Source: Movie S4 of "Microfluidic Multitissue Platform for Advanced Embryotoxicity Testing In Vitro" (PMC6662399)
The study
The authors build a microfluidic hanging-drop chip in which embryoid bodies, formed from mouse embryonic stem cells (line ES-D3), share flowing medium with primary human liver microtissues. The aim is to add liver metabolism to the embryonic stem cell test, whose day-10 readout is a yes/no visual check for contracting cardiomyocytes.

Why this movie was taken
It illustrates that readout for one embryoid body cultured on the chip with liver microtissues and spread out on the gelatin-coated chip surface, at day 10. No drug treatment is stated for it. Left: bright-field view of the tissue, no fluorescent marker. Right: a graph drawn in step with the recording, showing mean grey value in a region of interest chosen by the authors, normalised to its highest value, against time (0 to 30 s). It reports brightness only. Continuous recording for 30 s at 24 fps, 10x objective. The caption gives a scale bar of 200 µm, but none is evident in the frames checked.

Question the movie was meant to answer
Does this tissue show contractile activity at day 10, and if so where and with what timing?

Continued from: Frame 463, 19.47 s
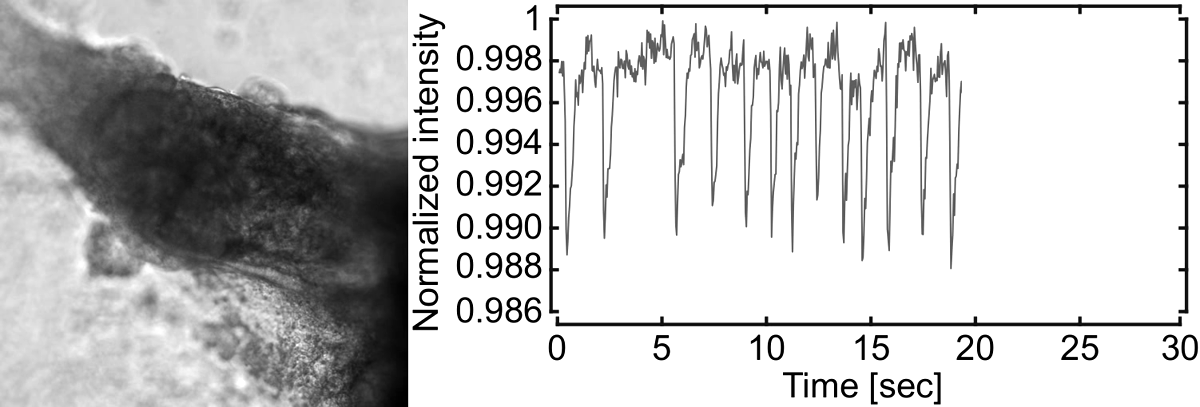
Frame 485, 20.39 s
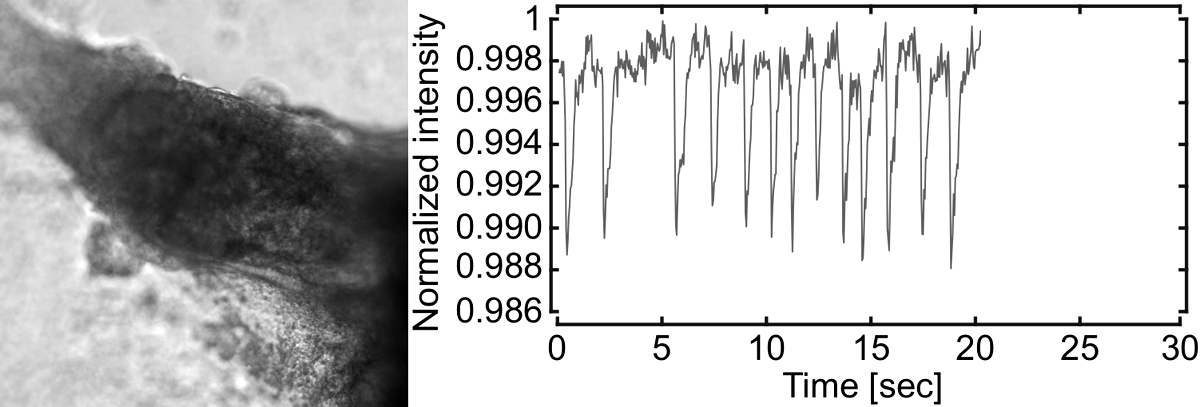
The muscle finishes relaxing from its thirteenth beat and rests, and near the end the margin group fires alone. The interior and most of the band hold still, but from 20.31 s the stretch of margin beside the cluster slides along the edge, and it is held there at 20.39 s while the main muscle has not yet contracted. About 1.5 s has passed since the last trough, already slightly longer than the preceding 1.4 s interval. The main muscle is therefore not returning to the roughly 1.1 s pace of the middle of the recording: its own pacemaker cells are probably still drifting toward threshold, or it is waiting for an impulse to cross slowly from the margin.

The trace regains about 0.997 by 19.6 s, then climbs more slowly to about 0.9995. Even after the lowest trough, there is thus no sign of muscle left shortened. The late climb comes with a very small further settling of the interior, a few hundredths of a beat's displacement, so slow elastic lengthening may contribute, though drifting brightness could too.

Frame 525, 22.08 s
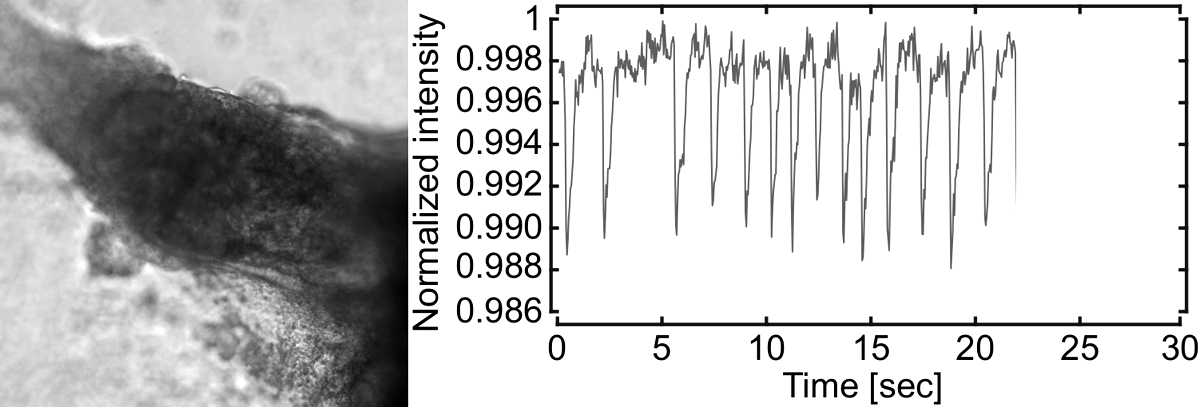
The tissue beats a fourteenth time and appears to be starting a fifteenth, in a slower, still uneven rhythm. The fourteenth trough comes near 20.6 s, about 1.7 s after the last, and the trace is falling steeply again by 22.08 s, roughly 1.5 s later. Intervals since the eleventh beat thus all exceed the roughly 1.1 s average of the middle stretch. I was too quick to dismiss the 1.7 s gap before the twelfth beat as the start of slowing: pacemaker cells probably now take longer to reach threshold, or a slower group leads.

The margin stretch beside the cluster, already pulled at 20.39 s, stays so at 20.48 s; the whole margin and interior join by 20.56 s, peak near 20.65 s, and are settled by 21.1 s. The margin group therefore led by about 0.25 s and much the same main muscle followed. The dip is the usual 0.8 to 0.9%, and its stepped recovery returns.

At 22.08 s all of the visible tissue still looks relaxed despite the falling trace. As at 18.88 s, the graph runs slightly ahead of the video.

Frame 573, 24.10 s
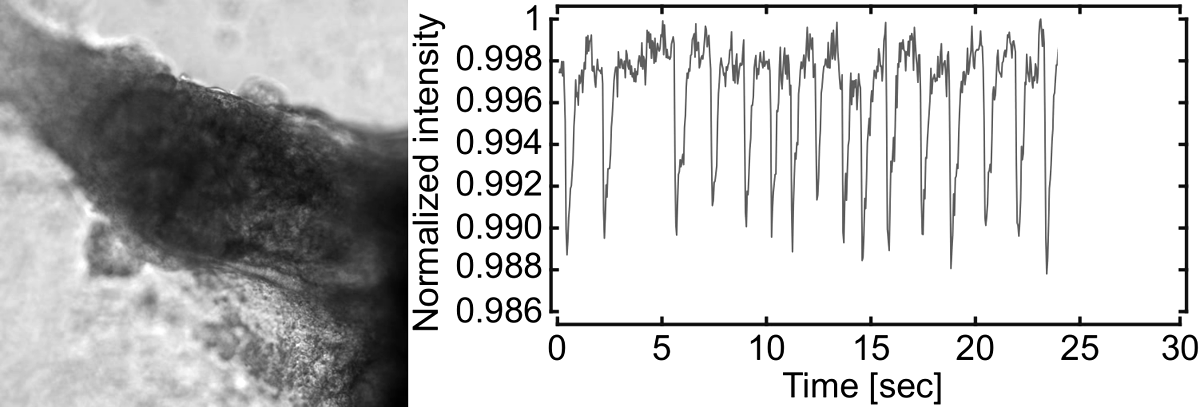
The tissue completes its fifteenth beat and fires a sixteenth, holding the slower pace. The troughs come near 22.15 and 23.5 s, so the last five intervals run roughly 1.7, 1.4, 1.7, 1.5 and 1.4 s, averaging about 39 beats per minute. This supports a lasting slowdown from the middle stretch: pacemaker cells probably take longer to reach threshold, or a slower group leads.

In the fifteenth beat the whole band is displaced at 22.16 s and the margin stretch beside the cluster twitches afterward, at 22.33 to 22.50 s, with rest by 22.6 s. In the sixteenth the two move almost together, from 23.51 s; the margin and cluster are partly back by 23.76 s and near rest by 24.10 s. The gap between the groups thus shrinks from about 0.2 s to nearly nothing in one beat, so they are linked but not locked.

The sixteenth trough is the lowest so far, and the dip is about 1.2%. It starts from a brief brightness peak, however; measured from the preceding plateau it is about 1.0%, and the displacement is no larger than in several earlier beats, which argues against a stronger contraction. The tissue looks still during that peak, so its cause remains unclear.

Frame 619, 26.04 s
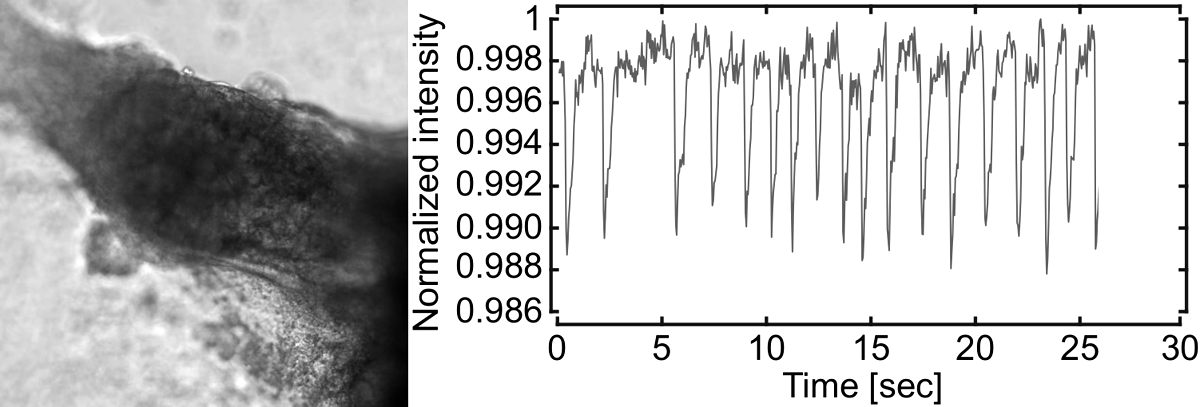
The tissue beats a seventeenth and an eighteenth time at a quicker pace, so I called the slowdown lasting too soon. The troughs come near 24.55 and 25.8 s, making the newest intervals about 1.1 and 1.3 s, or roughly 55 and 46 beats per minute, within the range of the faster middle stretch. The rate probably wanders up and down as pacemaker cells vary in how soon they reach threshold; competing pacemaker groups remain possible.

The upper margin and its cluster are pushed outward at 24.61 s, partly back at 24.78 s and at rest by 25.15 s. They stay still through 25.87 s and are outward again at 26.04 s, when the trace is already rising, so probably much the same muscle responds to both beats.

The dips, about 0.9% and 1.0%, are ordinary, and the seventeenth recovers with the familiar step near 0.993. The trace regains 0.998 between beats, so the shorter rests still allow near-complete relaxation.

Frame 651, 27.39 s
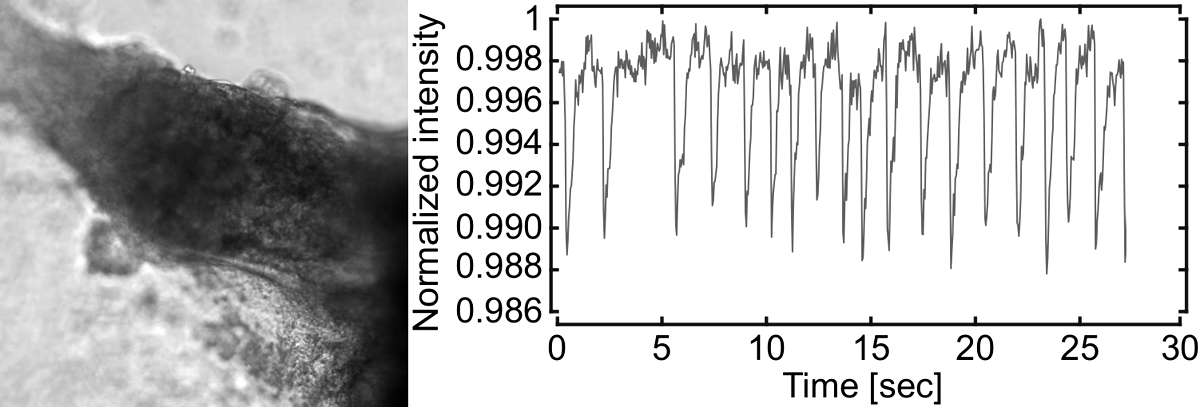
The muscle completes its relaxation, rests and fires a nineteenth beat, at an intermediate pace. During the return from the eighteenth beat the margin stretch beside the cluster twitches late, at 26.29 to 26.46 s, about 0.33 s after the main onset and the longest lag so far; the trace's hesitation near 0.992 falls around the same time, as in the third beat. The late margin contraction therefore probably helps make these longest shoulders.

The new trough comes near 27.2 s on the graph, about 1.4 s after the eighteenth and equivalent to roughly 43 beats per minute. After intervals of about 1.1 and 1.3 s, this fits a rate that wanders as pacemaker cells vary in how soon they reach threshold, though three intervals are too few to call it slowing.

The tissue is at rest by 26.54 s and still through 27.18 s. By 27.39 s the upper margin is outward again and the interior distorted, with no margin twitch beforehand, so the impulse probably recruits much the same main muscle first. The dip is an ordinary 0.9 to 1.0%, although the trace had regained only about 0.998. The tissue had visibly returned to its resting position, so this gives no good evidence of incomplete relaxation.

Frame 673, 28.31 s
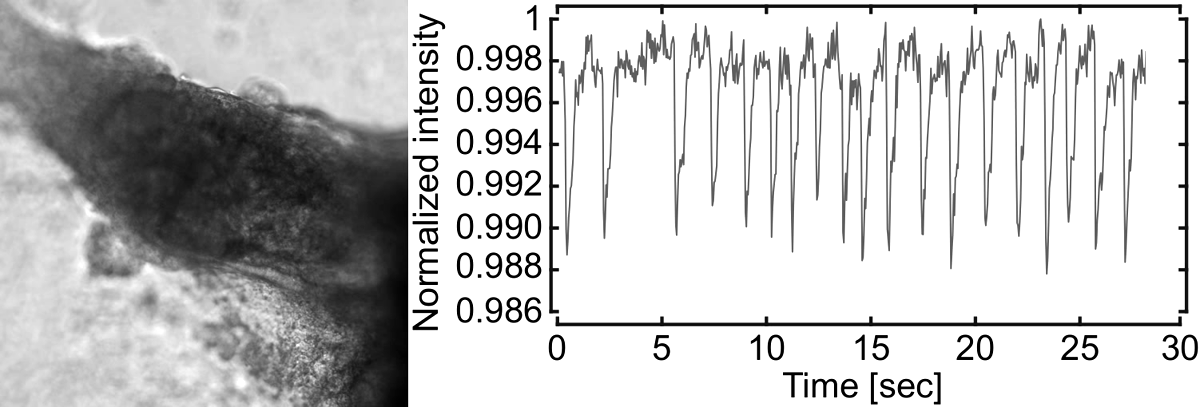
The main muscle relaxes from its nineteenth beat while the margin group fires behind it, and then everything rests, with no twentieth beat under way by 28.31 s. The upper margin and interior are already moving back at 27.56 s; from 27.64 to 27.81 s the stretch beside the cluster slides along the edge again in its own small twitch, about 0.25 s after the main onset, and all is at rest by 27.89 s. The return takes roughly half a second, as in the first beats, so calcium removal and elastic recoil probably work about as fast now as at the start.

The trace again pauses near 0.993 before climbing to about 0.998. The margin twitch falls in this part of the recovery and may contribute, but brief pauses also occur in beats where the margin fired first, so uneven relaxation or sliding texture remains possible.

About 1.1 s has passed since the trough, which rules out an interval as short as the fastest ones but cannot show whether the pace is slowing. Pacemaker cells are probably drifting toward threshold again.

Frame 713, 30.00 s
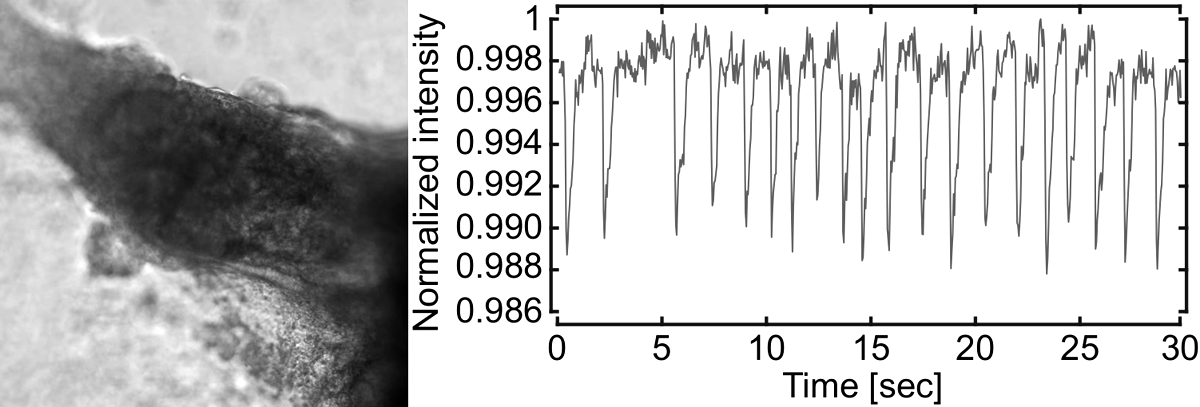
The tissue beats a twentieth time and relaxes, so its cardiomyocytes still contract as the recording ends. The margin stretch beside the cluster leads again, from 28.74 s; the whole band follows at 28.90 s, peaks near 29.0 s and is at rest by 29.45 s. The trough comes about 1.6 s after the nineteenth. The last intervals lengthen from 1.1 through 1.3 and 1.4 to 1.6 s, but earlier runs reversed, so this is probably more wandering of the pacemaker rate. At 29.92 s the margin stretch twitches alone, around the time of the trace's final small fall; the recording stops before showing whether a main beat follows.

Overall, the tissue passes the contraction readout: 20 whole-band beats in 30 s, averaging about 40 per minute with intervals of 0.9 to 3.5 s, plus 21 small margin twitches, one with each beat and one at the end. The margin group leads in nine beats and follows or nearly coincides in eleven, so the tissue probably holds two loosely coupled groups rather than one uniform patch. Both were silent during the 3.5 s pause, so a dropped impulse would have to have been blocked before reaching either. A single recording cannot reveal what the liver microtissues contributed.

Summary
An embryoid body grows cardiomyocytes that beat without nerves: pacemaker cells drift to threshold, gap junctions probably spread the impulse, and calcium entry and release switch on myosin. None of these steps is labelled here; the movie shows the mechanical result.

The tissue contracts 20 times in 30 s, averaging about 40 beats per minute. Each beat distorts the dense band's interior, pushes its upper margin outward and draws its narrow end toward the middle. A short stretch of upper margin beside the rounded cluster also makes its own twitch, about a fifth as large, from about 0.3 s before to 0.33 s after the main onset. Shortening is fast and relaxation slower: the return takes about half a second in most beats and only about 0.3 s in the fast stretch, as expected if calcium must be cleared and elastic recoil restores length.

Pace wanders. Early troughs near 0.5, 2.25 and 5.7 s leave gaps of 1.8 and 3.5 s. From about 10 to 16 s intervals shorten to 0.9–1.3 s, lengthen to 1.4–1.7 s until about 23.5 s, then run between 1.1 and 1.6 s. The tissue returns to nearly the same resting position throughout, with no visible lasting shortening.

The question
The movie answers clearly that this tissue contracts at day 10: repeated, local, reversible movement is visible at 0.42, 2.19, 7.42, 12.47, 17.61 and 25.96 s, with rest between. The surroundings stay still and the opposite margin's cluster moves only about a quarter as far, which argues against chip motion.

Timing is also well answered: 20 spontaneous beats, irregular, at intervals of 0.9 to 3.5 s, and 21 margin twitches, the last at 29.92 s with no main beat before the recording ends.

Location is answered in part. At least two regions contract: a main mass that moves the whole band, and the margin stretch beside the cluster. The limits of the main muscle stay uncertain because passive cells may be pulled along. Without a marker, cardiomyocyte identity is inferred from the beating. The movie cannot show the effect of the liver microtissues.

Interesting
1. The two groups keep close company but not a fixed order: the margin leads in nine beats and follows or nearly coincides in eleven, and the order can reverse from one beat to the next. Two loosely coupled pacemaker groups, or one impulse crossing a slow junction from either side, could do this. The study's supplement likewise describes several beating areas within one embryoid body in mono-culture. Voltage or calcium imaging of both regions, before and after a gap-junction blocker, would separate the two.

2. The one 3.5 s pause is nearly twice its neighbours, and neither group moves in it. A skipped discharge or slow pacemaker explains this simply; a blocked impulse would have to be stopped before both groups. The irregularity is certain; its cause is not.

3. Neither dip depth nor displacement grows with the preceding rest, although contractions are briefer during the fast stretch. Calcium stores may refill quickly, or contraction may depend little on them: calcium transients have been attributed to membrane entry alone in primary embryonic mouse cardiomyocytes, but to release from stores in cells from mouse embryonic stem cells [PMC2671137]. Confidence is low because movement is not force. Pacing at set intervals while measuring calcium and force, with and without ryanodine, would test this.

4. The longest pauses in recovery, in the third and eighteenth beats, fall around a late margin twitch, which probably helps make them. Briefer pauses also occur where the margin fired first, so uneven relaxation or sliding texture must explain those.

